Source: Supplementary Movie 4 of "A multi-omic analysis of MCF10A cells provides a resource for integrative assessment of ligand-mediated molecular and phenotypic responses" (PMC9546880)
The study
The authors treat MCF10A cells, a nontransformed human mammary epithelial line, with one of several ligand conditions (EGF, HGF, OSM, or BMP2, IFNG or TGFB each combined with EGF; PBS as control) and measure molecular and cellular responses over 48 h.

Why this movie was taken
It belongs to a set of live recordings, one per condition; the label in the frames reads TGFB + EGF. Cells were plated on collagen-1, kept 18 h in medium without EGF and insulin, then given 10 ng/ml TGFB and 10 ng/ml EGF in fresh medium at 0 h. Single panel, greyscale phase contrast, no fluorescent marker. IncuCyte FLR, 10X objective, one image every 30 min for 48 h; the clock at lower right shows hours after ligand addition. No scale bar is visible in the frames seen.

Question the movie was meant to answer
How do the number, shape, arrangement and movement of the cells in the field change, if at all, over 48 h in TGFB plus EGF?

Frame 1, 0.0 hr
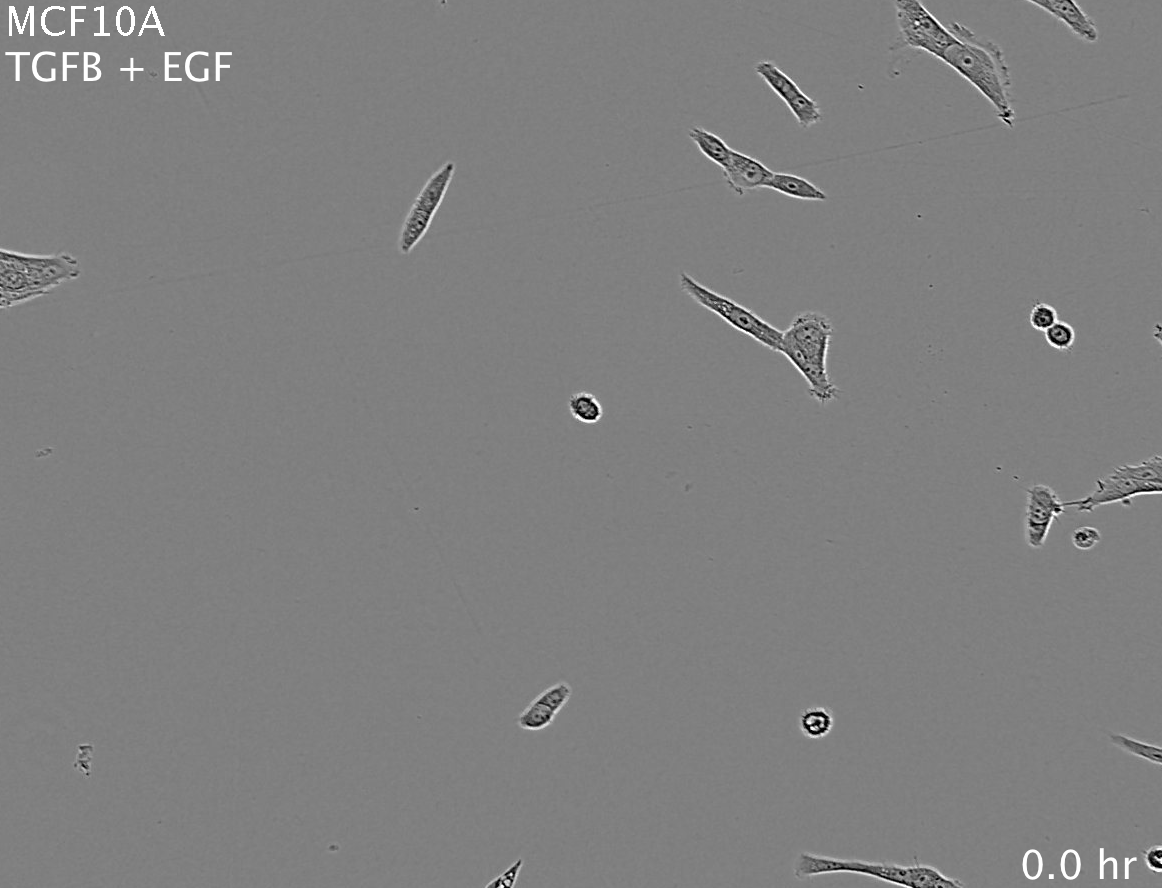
MCF10A cells are nontransformed mammary epithelial cells that grip collagen through integrins, crawl by pushing out actin-rich lamellipodia, and bind neighbours through E-cadherin junctions, normally growing as cohesive islands. They depend on EGF: its receptor signals through ERK and PI3K to drive cell-cycle entry, survival and motility. TGFB signals through SMAD2/3 and, in many epithelia, slows proliferation, strengthens matrix adhesion and pushes cells toward a flatter, mesenchymal-like state with weaker cell contacts. The experiment asks what cells do when both signals arrive together.

At 0 h the cells show their starved starting state, since ligand has had no time to act. Roughly thirty cells occupy the field, counting nuclei inside tight pairs, so most of the collagen is free. Many are narrow spindles, alone or joined into pairs and short chains; similar spindles stand in the companion PBS recording at 0 h, so their elongation reflects culture without EGF and insulin, not TGFB. A few cells are broader, with ruffled or spiky margins, so some protrusive activity persists, and one pair is linked by a thin process. Several cells are round and bright-edged, hence poorly attached, and one of these already holds large vacuoles. The two touching round cells could be daughters of a recent division, but loosely attached or dying cells would look similar in a single frame.

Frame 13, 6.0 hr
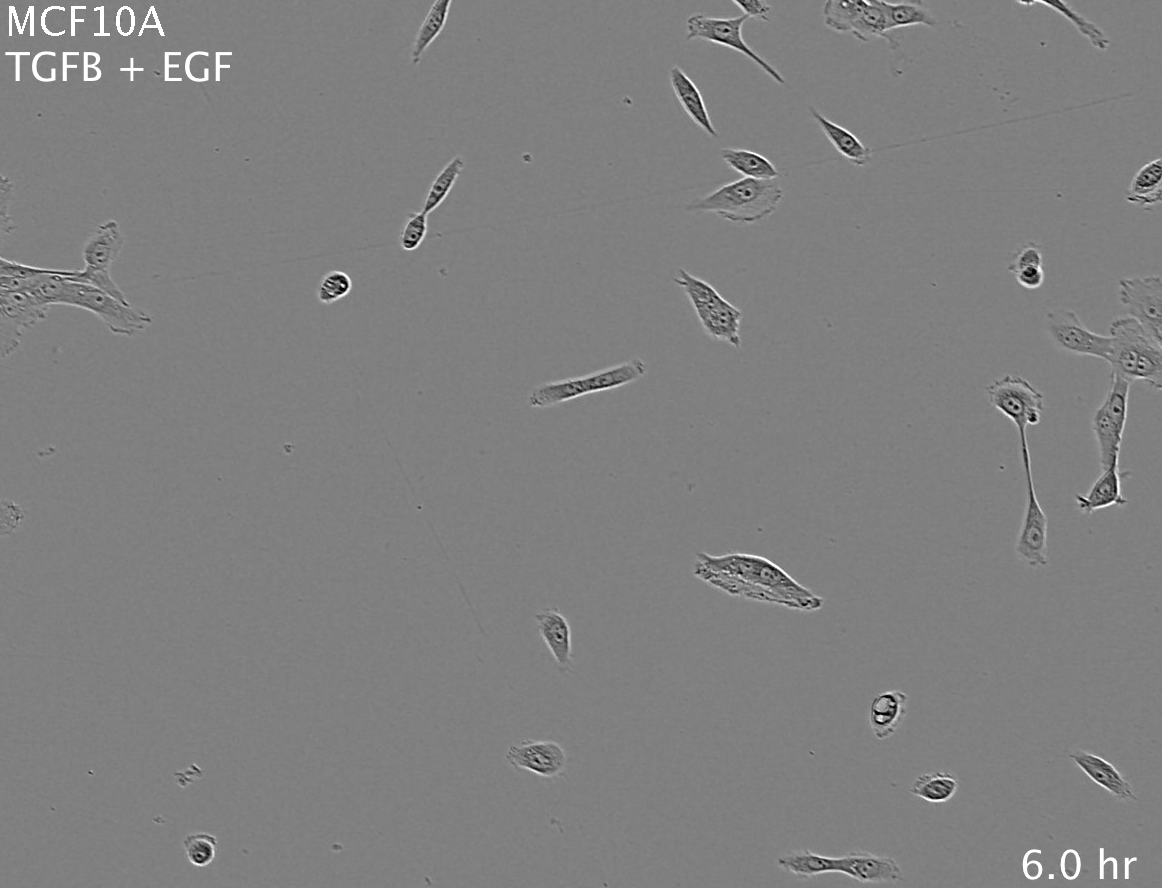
The cells have left their starved state within hours and become motile, pulling existing pairs apart. The joined oval pair toward the bottom draws into a dumbbell, thins to a tether and is two separate cells by 6 h; the three-cell chain also breaks up. A broad, two-nucleus cell or tight pair leaves its spindle partner by 1 h, then crawls off behind a wide lamella. EGF probably drives this through PI3K, Rac and ERK, strengthening protrusion until crawling forces beat the contacts; in the companion PBS recording cells barely move over these hours. TGFB may contribute, but six hours is early for junctional reprogramming.

The touching round cells from 0 h spread by 0.5 h and crawl apart on a long bridge until 3 h. The bridge then snaps, and both recoil into spheres by 3.5 h. One cleaves at 4 h and the other by 6 h, so they were not fresh daughters at 0 h but an older pair in step. A spindle also rounds into a doublet at 3 h and respreads. Such early divisions probably began in cells already past G1, too soon for EGF-driven re-entry.

At the right edge, a spread cell carries two adjacent nuclei by about 5 h. Cell number has risen, partly through arrivals.

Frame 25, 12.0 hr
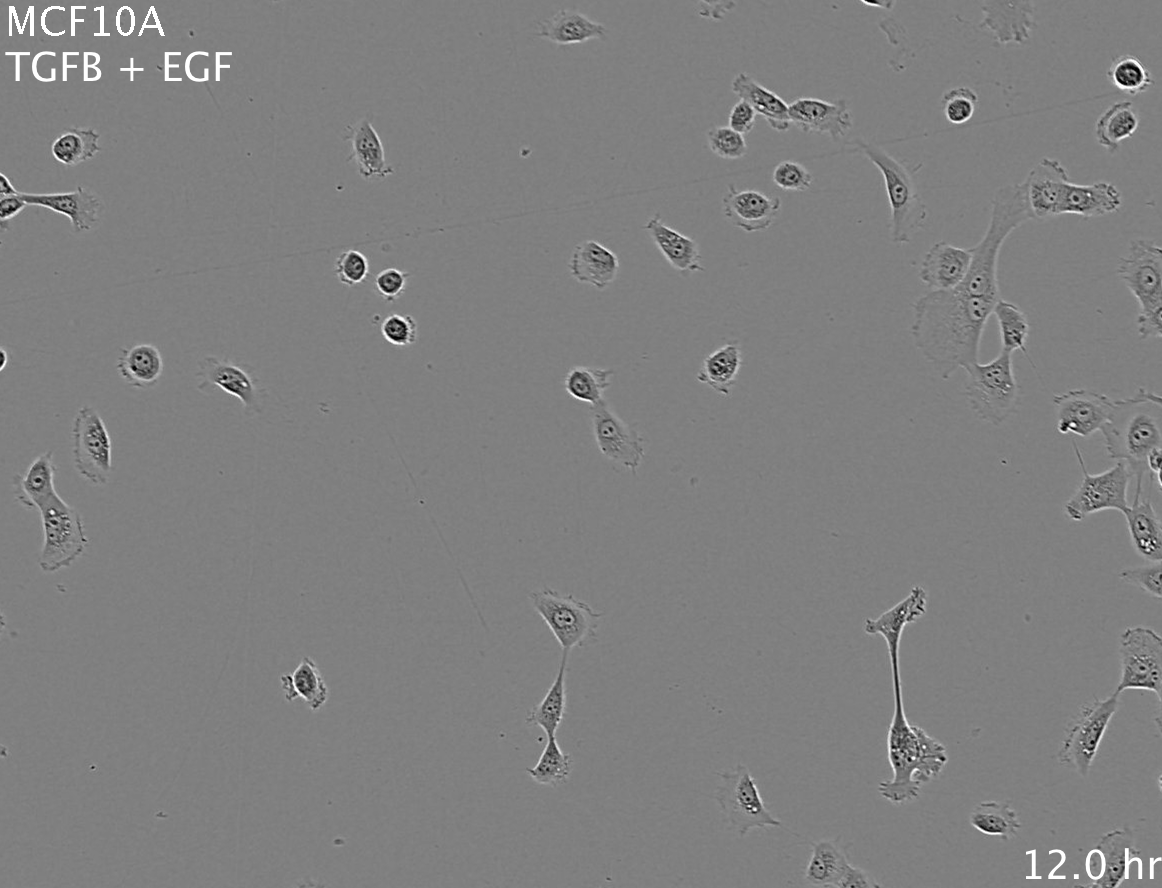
The cells now make and break contacts repeatedly, so the scattering by 6 h was not a one-way loss of adhesion. The rod-shaped pair mid-field draws into a dumbbell at 7 h, separates by 8 h and has rejoined by 12 h. Near the right edge, cells join a group that advances into open collagen behind a thin, very broad lamella, while tethers to cells outside it snap. Junctions evidently still form, but traction often overcomes them.

Many spindles have become broader cells with ruffled or spiky margins, consistent with EGF-driven actin protrusion; TGFB may be adding matrix adhesion.

Cells also divide: one spindle shortens by 8 h, is a touching round doublet at 9 h and two linked cells at 10 h; another does the same an hour later. These cells were probably past G1, where TGFB's arrest usually acts. Division and arrivals both raise cell number.

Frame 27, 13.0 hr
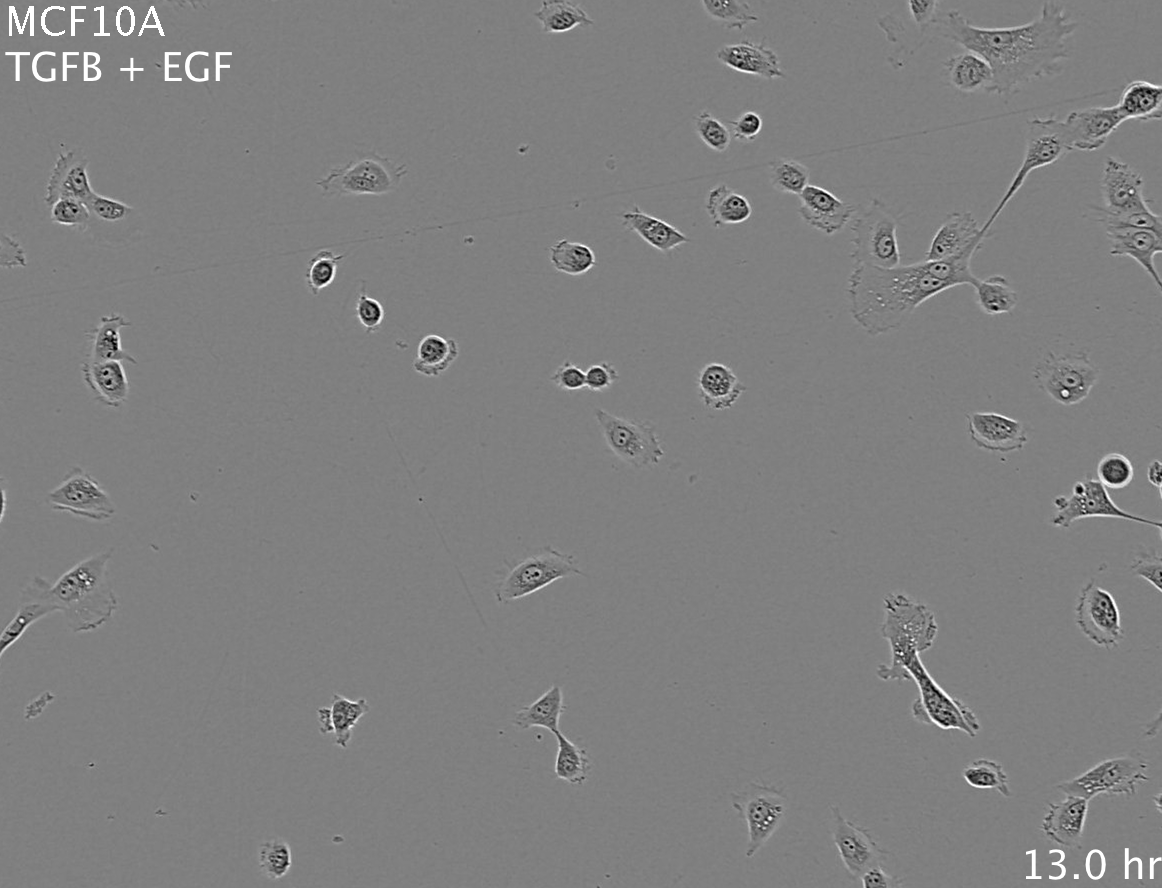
The cells keep trading neighbours, and the outcome of a stretched contact depends on how it balances traction. In the lower chain, the top cell's tether thins and is gone by 13 h as that cell crawls off, while its two partners stay linked. The dumbbell pair instead shortens its bridge and draws back together, probably by actomyosin contraction. The upper-right group advances behind its broad lamella, dragging a rear cell out on a long tether and losing a lower cell, yet a nearby spindle joins it. The two nuclei behind that lamella have been neighbours since about 5 h, with no clear border between them, so this may be one binucleate cell or two tightly joined.

Mid-field, a cell leaves its partner and rounds up by 12.5 h, then is a small touching doublet at 13 h: a division that shows mitotic rounding can also release contacts. A bright round cell near the right edge may be entering mitosis too, though detachment is possible. TGFB has evidently not stopped cells already committed to division.

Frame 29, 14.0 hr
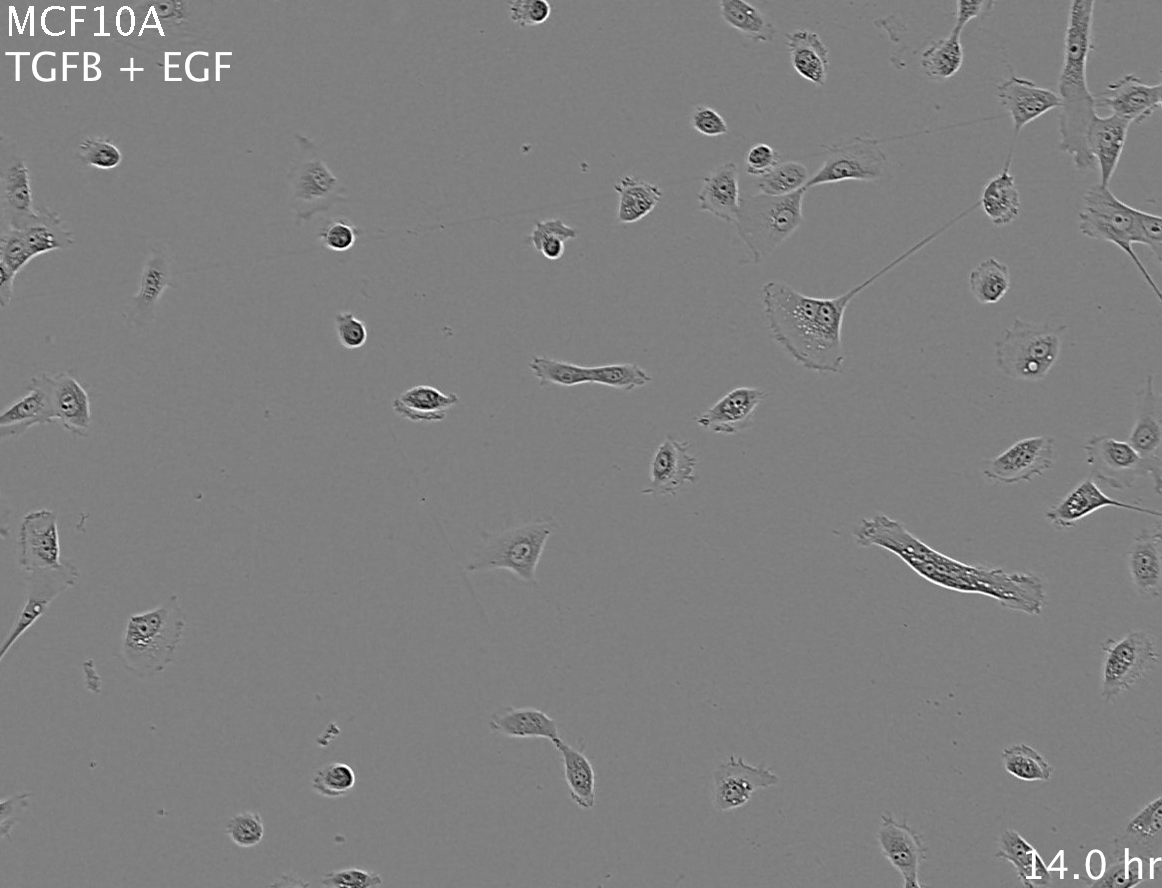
The broad two-nucleus cell leaves its neighbours and crawls into open collagen, its rear drawn into a long, thin, straight tether still joined to a trailing cell. Both nuclei stay close together behind one continuous lamella as it moves, so a binucleate cell is now more likely than two tightly joined cells. Because the nuclei were already side by side by about 5 h, any failed cytokinesis probably came before the ligands could act. The two upper cells it sheds regroup with a nearby pair: protrusion breaks one contact while new ones form elsewhere.

The dumbbell pair merges into one broad mass by 13.5 h, then stretches into a narrow strip with lamellae at both ends. The cells are probably pulling in opposite directions, although no border can be seen.

The bright round cell near the right edge was in mitosis: it gives a small doublet with retraction fibres at 13.5 h and apparently two spread cells by 14 h. The mid-field daughters also flatten and lengthen apart but stay linked, so newborn cells regain matrix adhesion within about an hour.

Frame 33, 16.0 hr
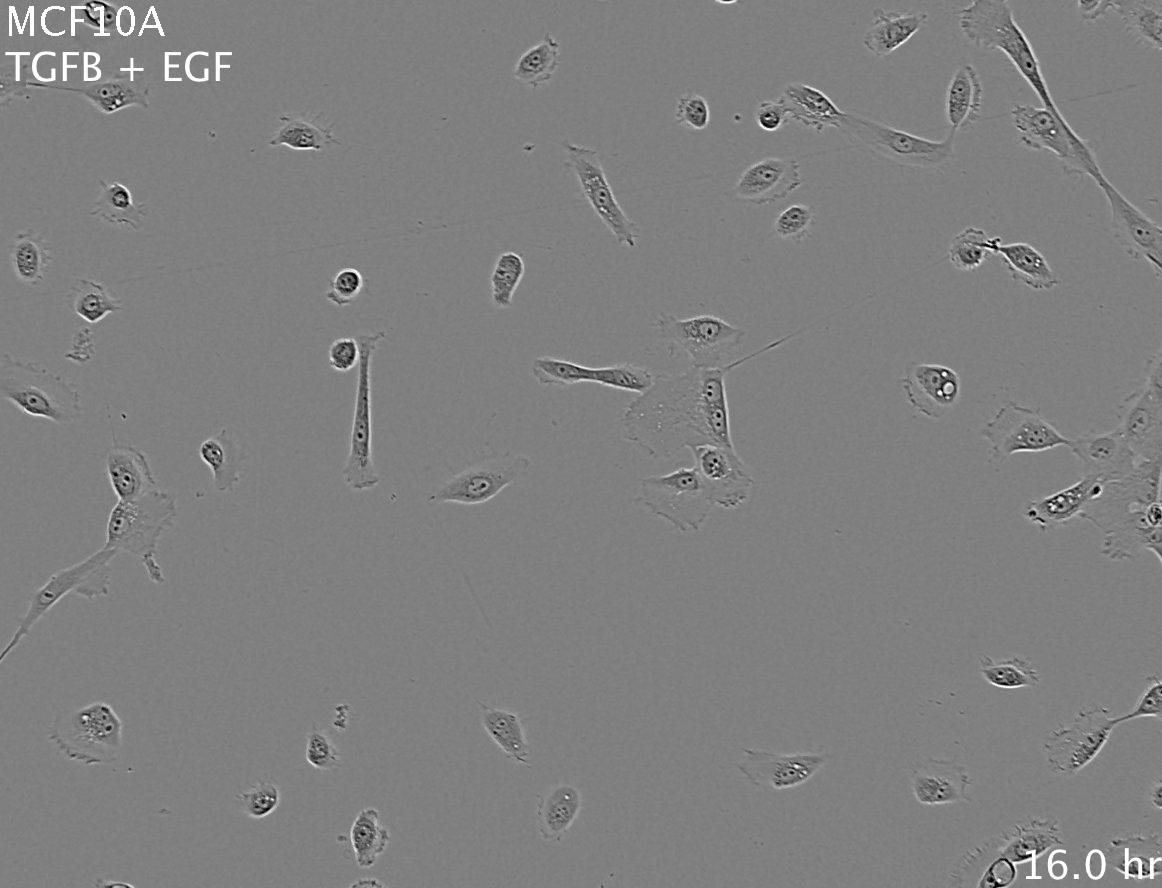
The cells keep trading contacts, but several now join into end-to-end chains and small clusters without settling into a compact epithelial island. The binucleate cell loses traction on its trailing tether: the strand thins to a faint thread while a thicker stub remains at its rear. A spindle meets its lamella at 14.5 h, and by 16 h it sits in a cluster of four, with a cell from the upper group apparently rejoining. Its two nuclei still travel together.

The stretched strip recoils into a compact mass by 14.5 h, then apparently respreads and joins the right-edge group. One end probably released and actomyosin tension pulled it in, so opposed pulling did not separate the pair. By contrast, the lower chain's two remaining partners part by 14.5 h.

An oval cell becomes a long rod between 15 and 15.5 h, too quickly to require a new gene programme; this elongation alone is not evidence of TGFB-driven EMT. I see no clear division.

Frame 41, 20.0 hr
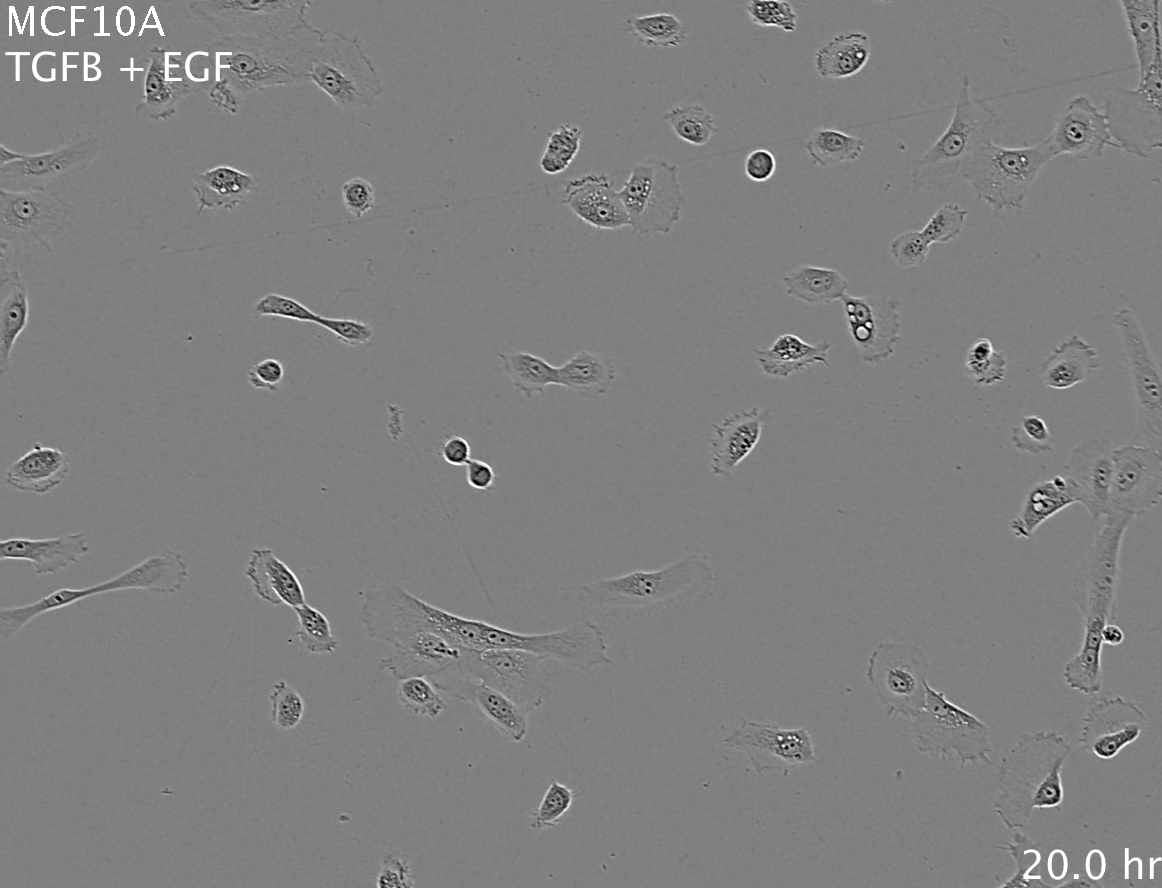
The cells keep dividing despite TGFB, and their mitoses are now late enough for some to follow EGF-driven re-entry from G1, though starvation history varies and this cannot be shown here. Left of centre, a small doublet spreads into linked cells by 18 h while the round cell beside it is itself a doublet by 18.5 h. Upper right, a cell joined to a stretched spindle divides at 19 h with a thread above it and a rod-like process below, so cleavage need not wait for every extension to retract. Near the right edge, round cells and doublets appear from 18.5 h. Mid-field, an oval cell at 19.5 h is apparently the bright linked doublet at 20 h. Division and arrivals continue to raise cell number.

The binucleate cell's cluster breaks up, and the cell crawls away to join a loose group below, stretching with lamellae at both ends. The long rod persists to 19.5 h, then apparently recoils into a compact cell, supporting reversible elongation. Broad, flat cells cluster at the upper left edge, which TGFB-enhanced adhesion may favour.

One cell's large vacuoles persist while it stays attached and moves; they may be fused macropinosomes or signs of stress. Another cell was vacuolated at 0 h, so ligand is not required.

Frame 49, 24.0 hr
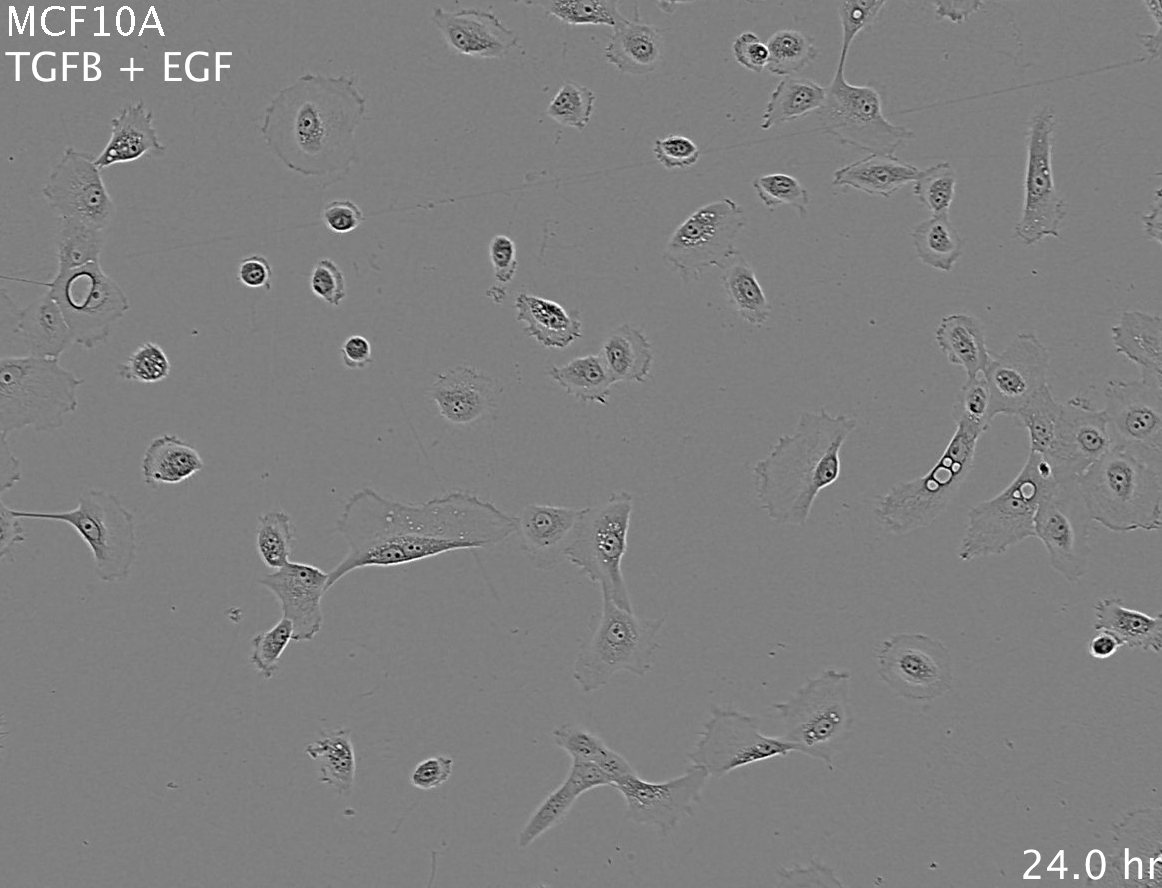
The cells keep dividing around 20–24 h, so TGFB has not imposed a complete arrest. The mid-field doublet at 20 h proves to be a division: the daughters spread by 20.5 h, lengthen apart on a thinning bridge and separate by 22.5 h. A round cell toward the upper right cleaves by about 20.5 h, and a lower spindle is a doublet at 22 h, then a respread pair. The field total changes little, so cells probably also leave across its edges.

Broad, flat cells enlarge the right-edge cluster, and vacuolated cells join it. Their vacuoles persist without visible death, arguing against immediately lethal stress. A left-edge cell carries a huge oval space beside its nucleus, probably a vacuole, though a gap it surrounds is possible.

Spreading remains uneven. Upper left, a linked pair separates by 21.5 h into compact cells that stay small beside two similar neighbours. The binucleate cell leaves its group and apparently reorients into a fan with one wide lamella, reflecting repolarised actin rather than a fixed mesenchymal shape.

